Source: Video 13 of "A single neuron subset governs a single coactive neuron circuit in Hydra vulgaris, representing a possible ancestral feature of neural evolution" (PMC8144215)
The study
The authors make transgenic Hydra vulgaris (strain AEP) with the calcium sensor GCaMP6s in neurons expressing the neuropeptide gene Hym-176A or one of its paralogs, and examine when these neurons are active and how the animal moves.

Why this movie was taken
It views two neuron subsets in one animal under a drug. The animal is an operative chimera: the upper half of a Hym-176B::GCaMP polyp (sensor in body column neurons) grafted to the lower half of a Hym-176A::GCaMP polyp (sensor in peduncle, or foot, neurons). It was soaked in 1% procaine, a voltage-gated sodium channel blocker, and held between two glass slides with a 0.1 mm spacer. Single greyscale panel, fluorescence dissection microscope; brighter means higher calcium. Both subsets carry the same sensor, so only position separates them. Recorded at 30 ms per frame, played at real-time speed; about half of the file's frames are distinct. No clock, scale bar or labels are visible in the frames supplied.

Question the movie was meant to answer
Under procaine, when do neurons in the body and foot regions light up relative to one another, and does the animal move?

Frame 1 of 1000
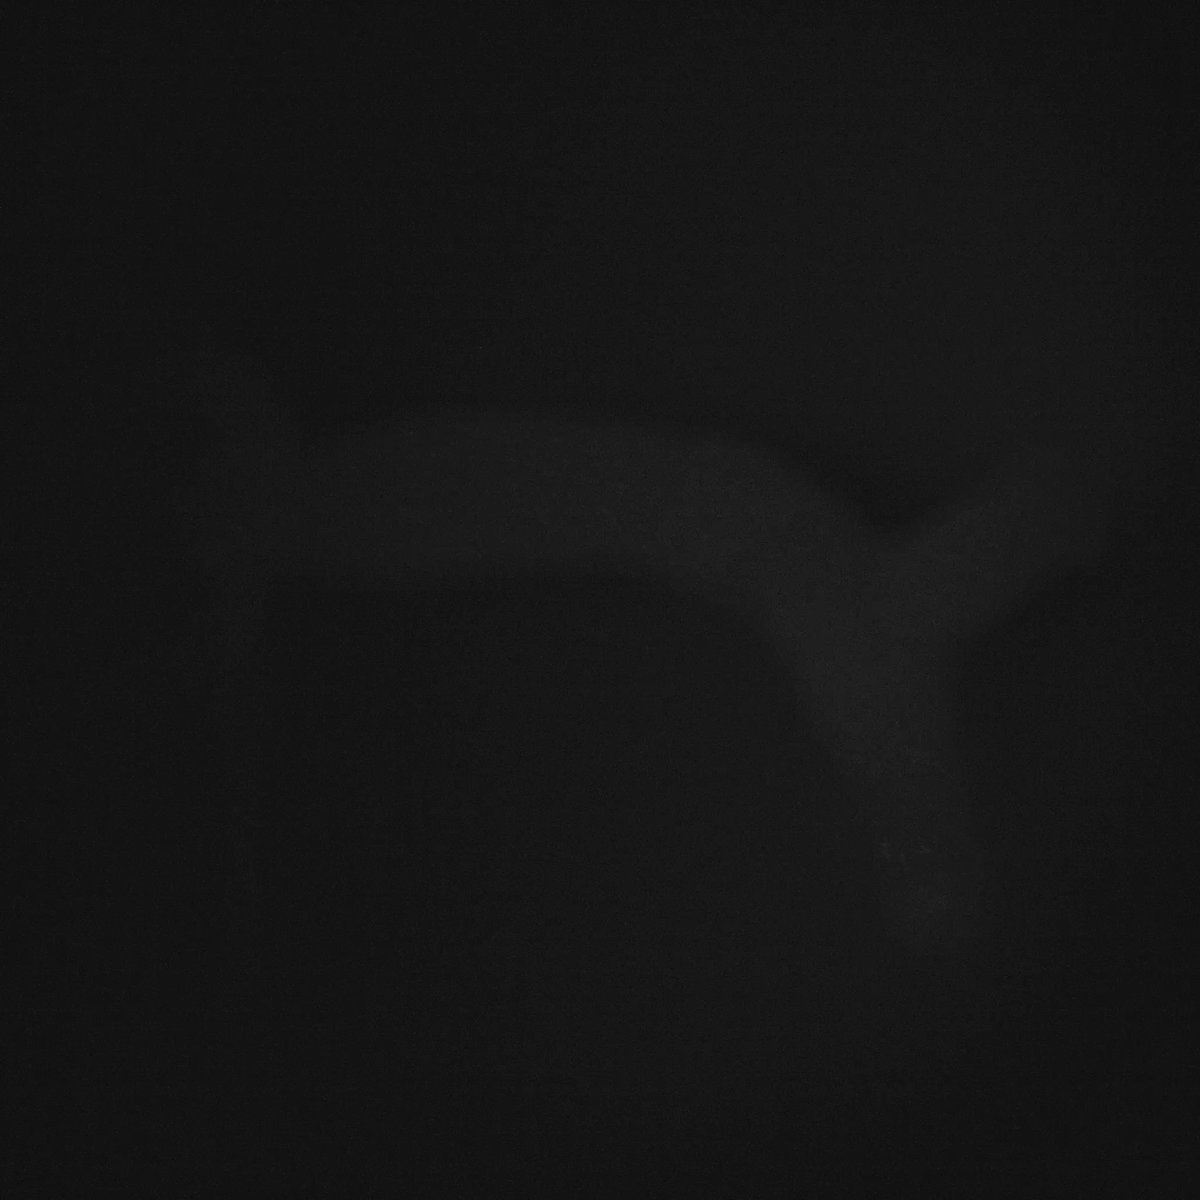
The animal is a Hydra polyp, a hollow tube of two epithelial layers whose cells double as muscle: in general, ectodermal fibres run lengthwise and shorten the body, while endodermal fibres run around it and narrow it. A diffuse nerve net with no brain coordinates them. In other Hydra work, synchronous firing of one body-wide network accompanies longitudinal contraction bursts. This chimera carries GCaMP6s in Hym-176B neurons of the column and Hym-176A neurons of the peduncle, so calcium rises in the two groups can be timed against each other across a graft. Procaine should block sodium channel-dependent spikes, testing whether either group still fires, whether they remain coupled, and whether muscle still responds.

At this moment both populations are quiet or near baseline. The column lies extended and gently curved, barely brighter than the background, with no clear network of lit neurons. The head is probably the end bearing faint, tentacle-like extensions, and the opposite tapering end is probably the peduncle and foot, where a few weak specks may be Hym-176A neurons with slight resting calcium. The side branch near the lower body is probably a bud. One frame cannot tell a pause between bursts from drug-induced silence, nor show whether the animal is immobile.

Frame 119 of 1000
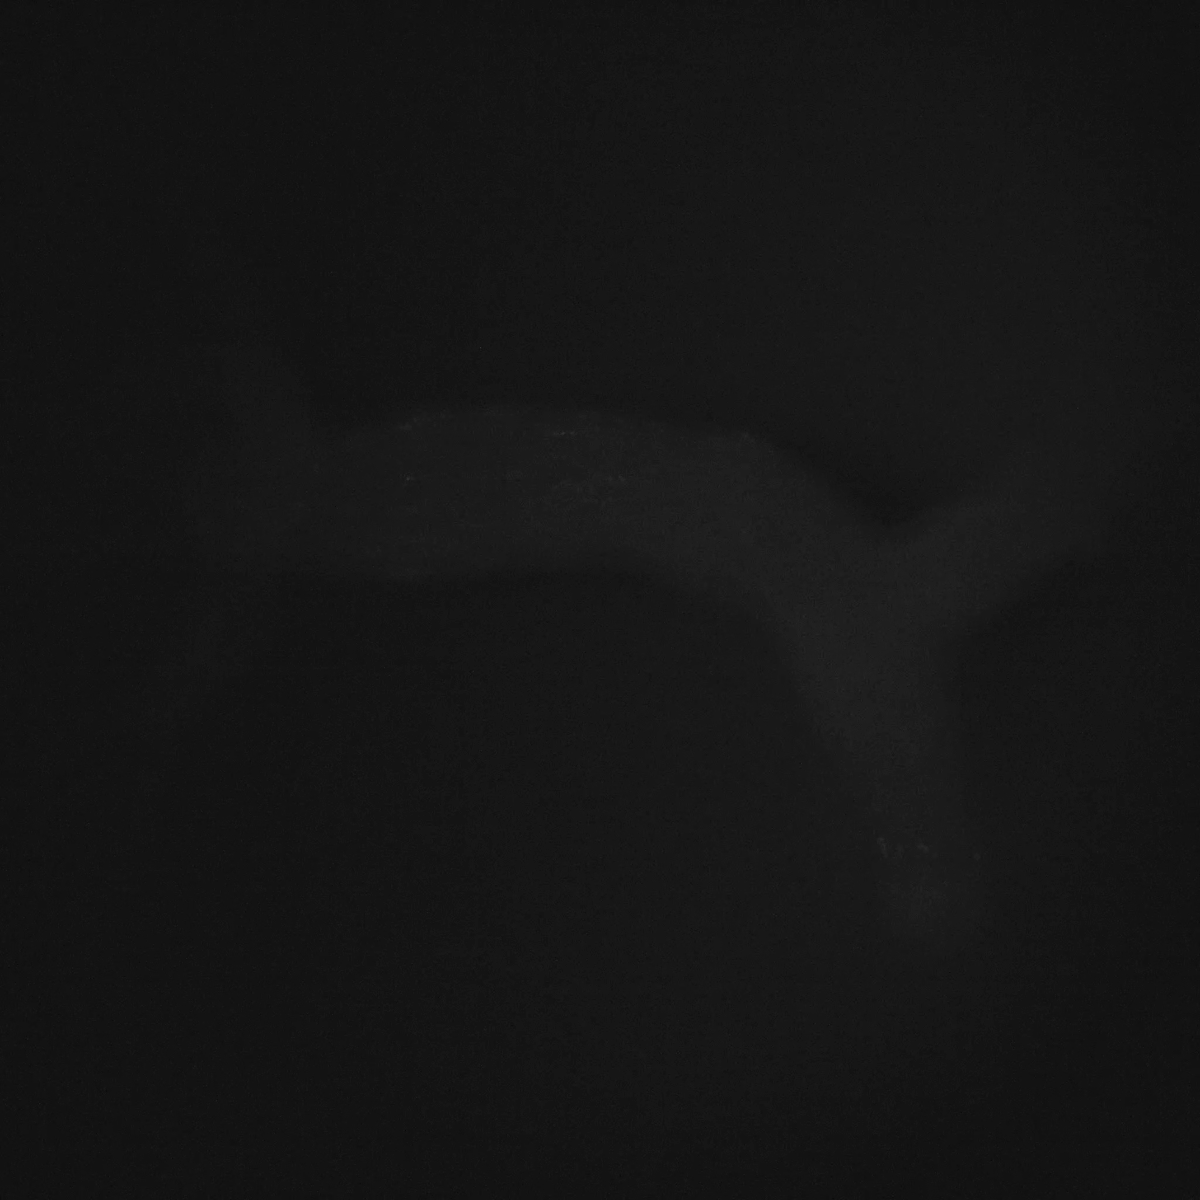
Hym-176B neurons in the column have begun to fire, or at least to take up calcium, about 0.2 s before this moment. After a long stretch with no distinct cells, small points and short streaks, probably cell bodies and neurites, appear along the upper and middle column within about a tenth of a second of one another. Their appearance together in separated places suggests a shared network event rather than one active cell. In the peduncle, the Hym-176A specks stay at their weak starting level while the column lights up and are only now beginning to rise, so the column leads here.

If these are spikes, procaine has not silenced the network; the block may be incomplete, or calcium channels may carry the signal. The column keeps its general length and curve, so no clear contraction accompanies this onset so far. The tentacles change angle before the column neurons light up, either through residual local muscle activity or passive drift.

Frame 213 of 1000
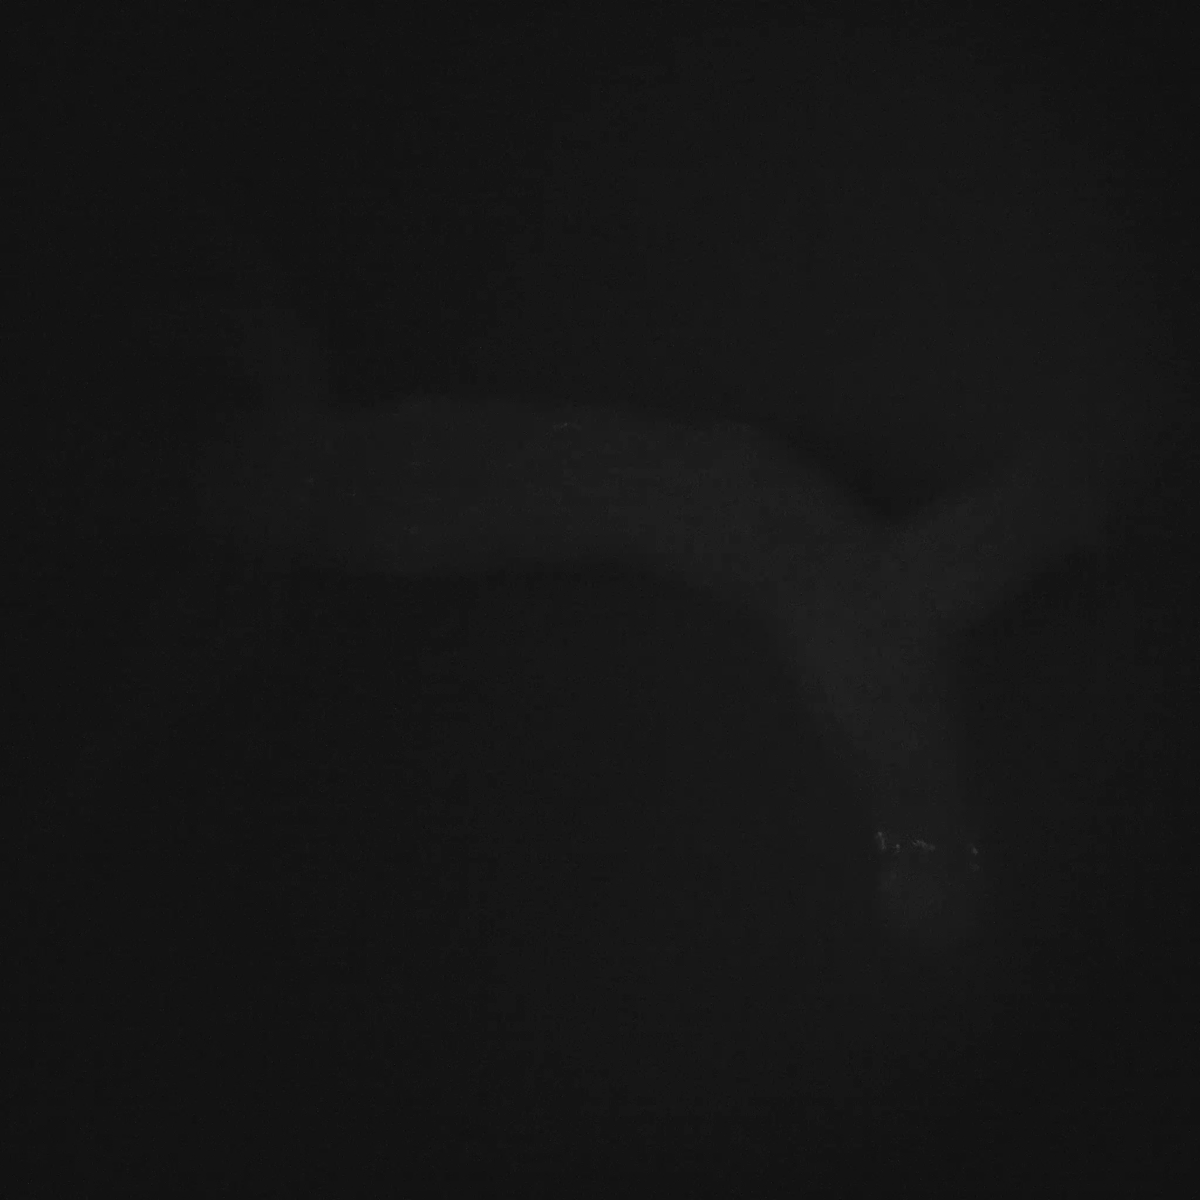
The Hym-176A neurons of the peduncle have fired just after the Hym-176B neurons of the column and are now recovering. Their rise starts about 0.2 s after the column's, takes most of its height within about 0.15 s, and spans a row of cells across the peduncle with a glow below it that is probably from out-of-focus neurons. Such a fast, shared rise fits one coordinated volley. The column-first order suggests that excitation spreads footward across the graft, though a common input or dimmer, slower sensor signal in one group could mimic it.

The column streaks then fade steadily, with no second rise, while the peduncle neurons dim over more than a second and stay well above their earlier level. That lingering signal fits slow calcium clearance and GCaMP6s decay.

Neither the column nor the peduncle visibly shortens; the body only shifts slightly, and the tentacles move. So procaine has not abolished neuronal calcium activity, yet the firing produces no clear body contraction. The drug may interrupt transmission to muscle or muscle excitability, or the volley may be too weak.

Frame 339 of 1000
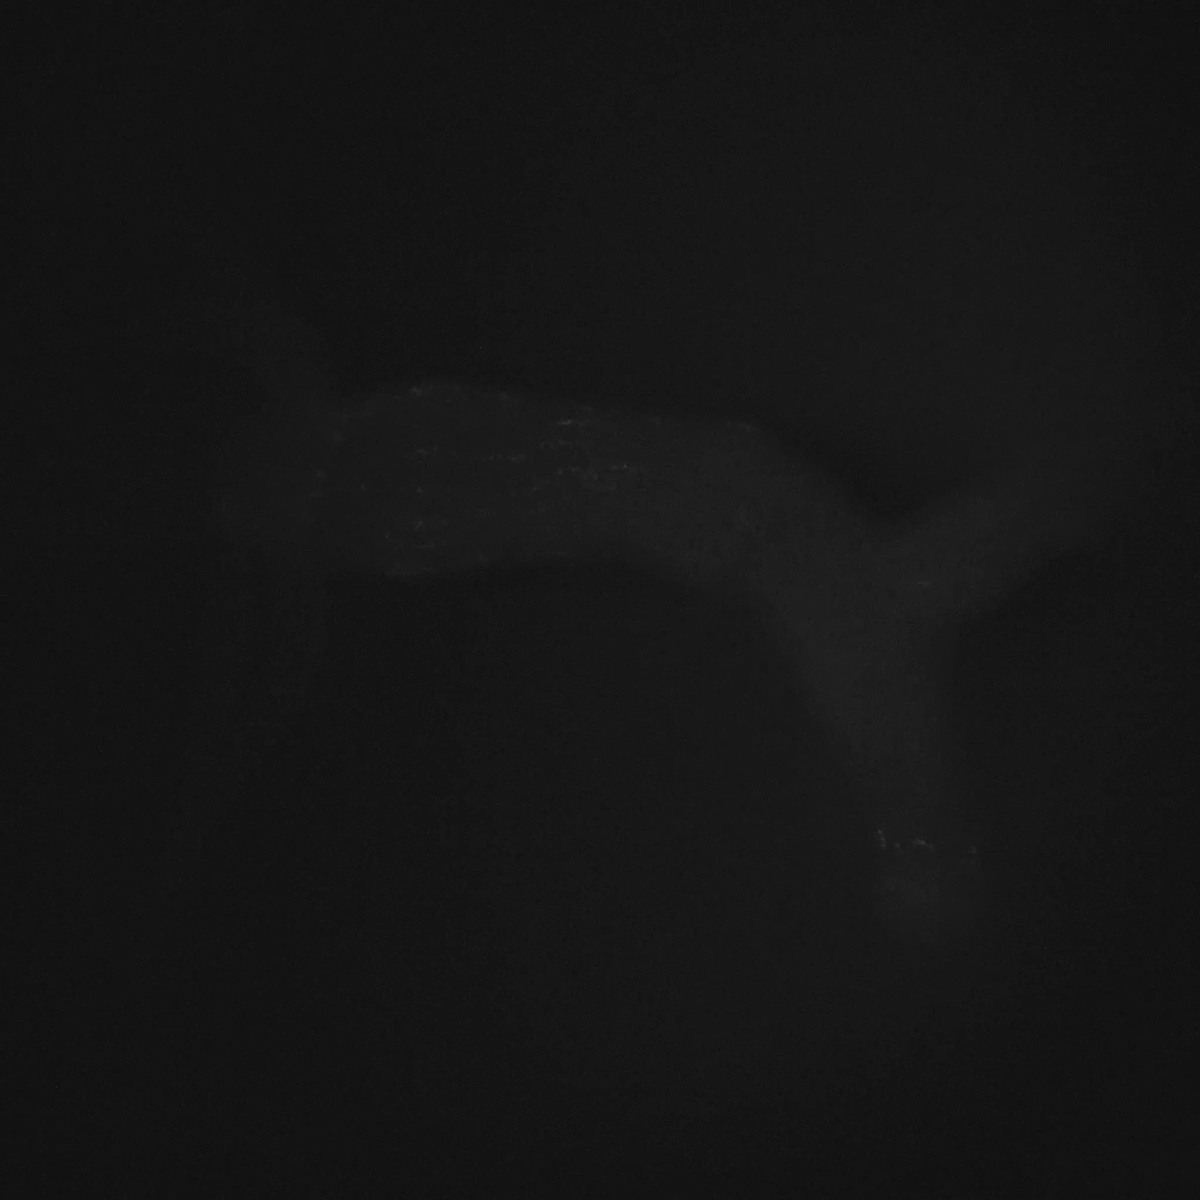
The Hym-176B neurons of the column fire a second, stronger volley. After only weak lingering signal in the mid column, cell bodies and short streaks brighten together from just below the head to the mid column, within about 0.2 s. Many streaks run lengthwise, as expected for neurites along the body axis. Such a broad, abrupt rise supports a network event that survives procaine, perhaps carried by calcium channels or incompletely blocked sodium channels.

The Hym-176A neurons of the peduncle do not join yet. They dim gradually throughout the pause and are still near their low point as the column lights up. That repeats the column-first order, but a later peduncle response is needed to tell coupling from independent firing.

The upper column has become slightly wider and the head end has drawn back a little. Because this slow change begins before the volley, the volley did not start it; weak residual muscle tone or passive settling are both possible. The rest of the body holds its length.

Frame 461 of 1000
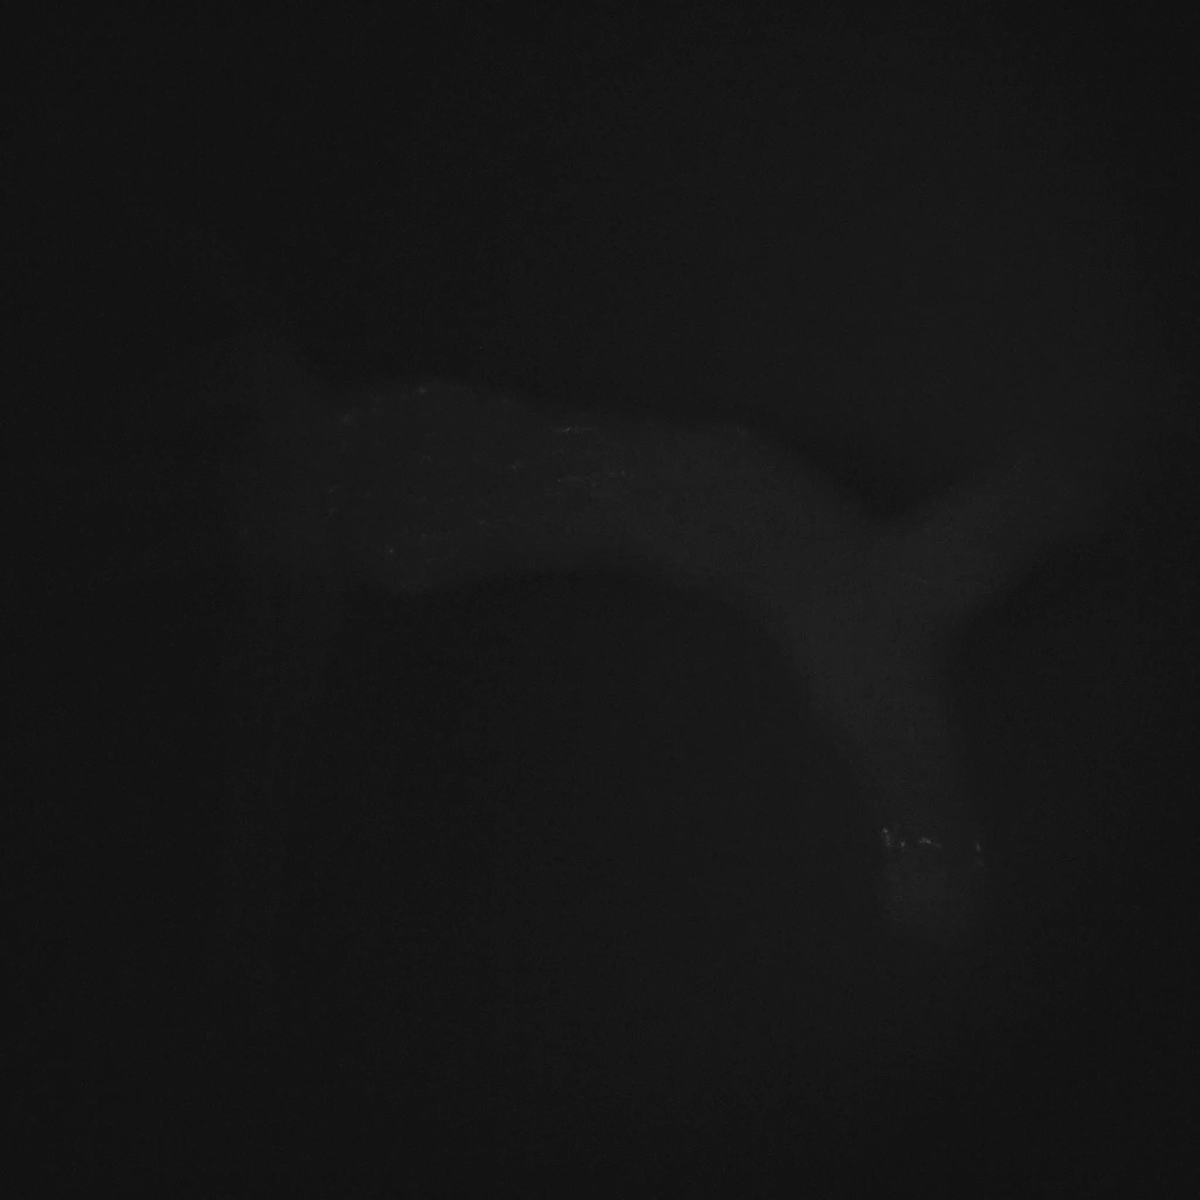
The Hym-176A neurons of the peduncle have answered the column's second volley and are now recovering. About 0.2 s after the Hym-176B neurons lit up, the same row of peduncle cells brightens sharply together while the column is still lit. The column-first order and lag of the first volley have therefore repeated, which makes independent firing less likely and supports coupling across the graft that survives procaine. In other work, Hym-176B column cells and the large peduncle cells that express Hym-176A both express the gap junction protein innexin 2 (PMC10942621), a possible route for such coupling. Whether excitation travels footward or both groups share an input with different delays remains open.

Both groups then lose calcium gradually over about a second and a half. The column streaks fade, while the peduncle cells stay distinct, probably through slow GCaMP6s decay or higher sensor levels.

The peduncle barely moves during its volley. The upper column goes on shortening and widening, each by about 5% in under two seconds, and the tentacles swing. This slow drift began before the firing and shows no clear step with it, so neuronal activity has triggered no obvious contraction so far.

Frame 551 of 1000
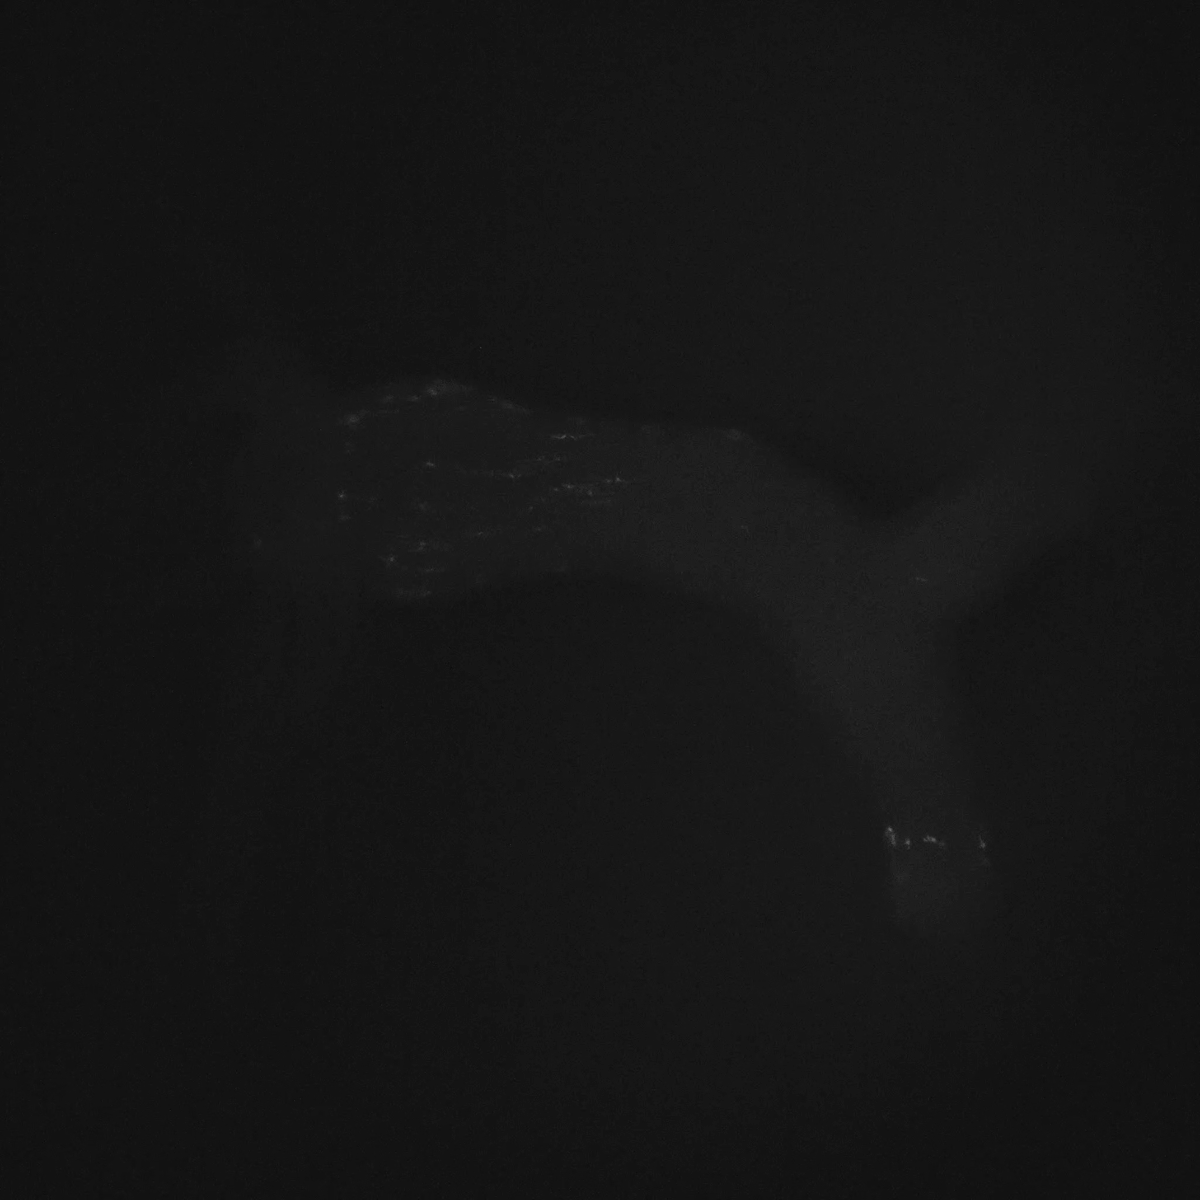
The Hym-176B neurons of the column fire a third volley, the Hym-176A neurons of the peduncle follow, and the column has just begun to fire again. Both groups first lose calcium; then column cell bodies and lengthwise streaks brighten together while the peduncle cells are still dim, and the peduncle row rises sharply about 0.2 s later. A third repeat of the same order makes chance coincidence unlikely. The volleys start roughly three seconds apart, so the network is probably being driven by a pacemaker-like rhythm that survives procaine. About half a second after the volley's start, the column cells step up a second time while the peduncle is still dimming, so this looks like a short burst rather than a single discharge.

A lone cell near the base of the presumed bud also lights up with the column, before the peduncle, so activity reaches at least one neuron between the two main groups, though its subset is uncertain.

Movement now changes in step with firing. As the volley starts, head-side cells and mid-column cells draw toward each other, and the upper column shortens about two and a half times faster than before, by some 4% in half a second. The lower column and peduncle keep their length and are simply carried along. So some weak longitudinal contraction probably survives procaine.

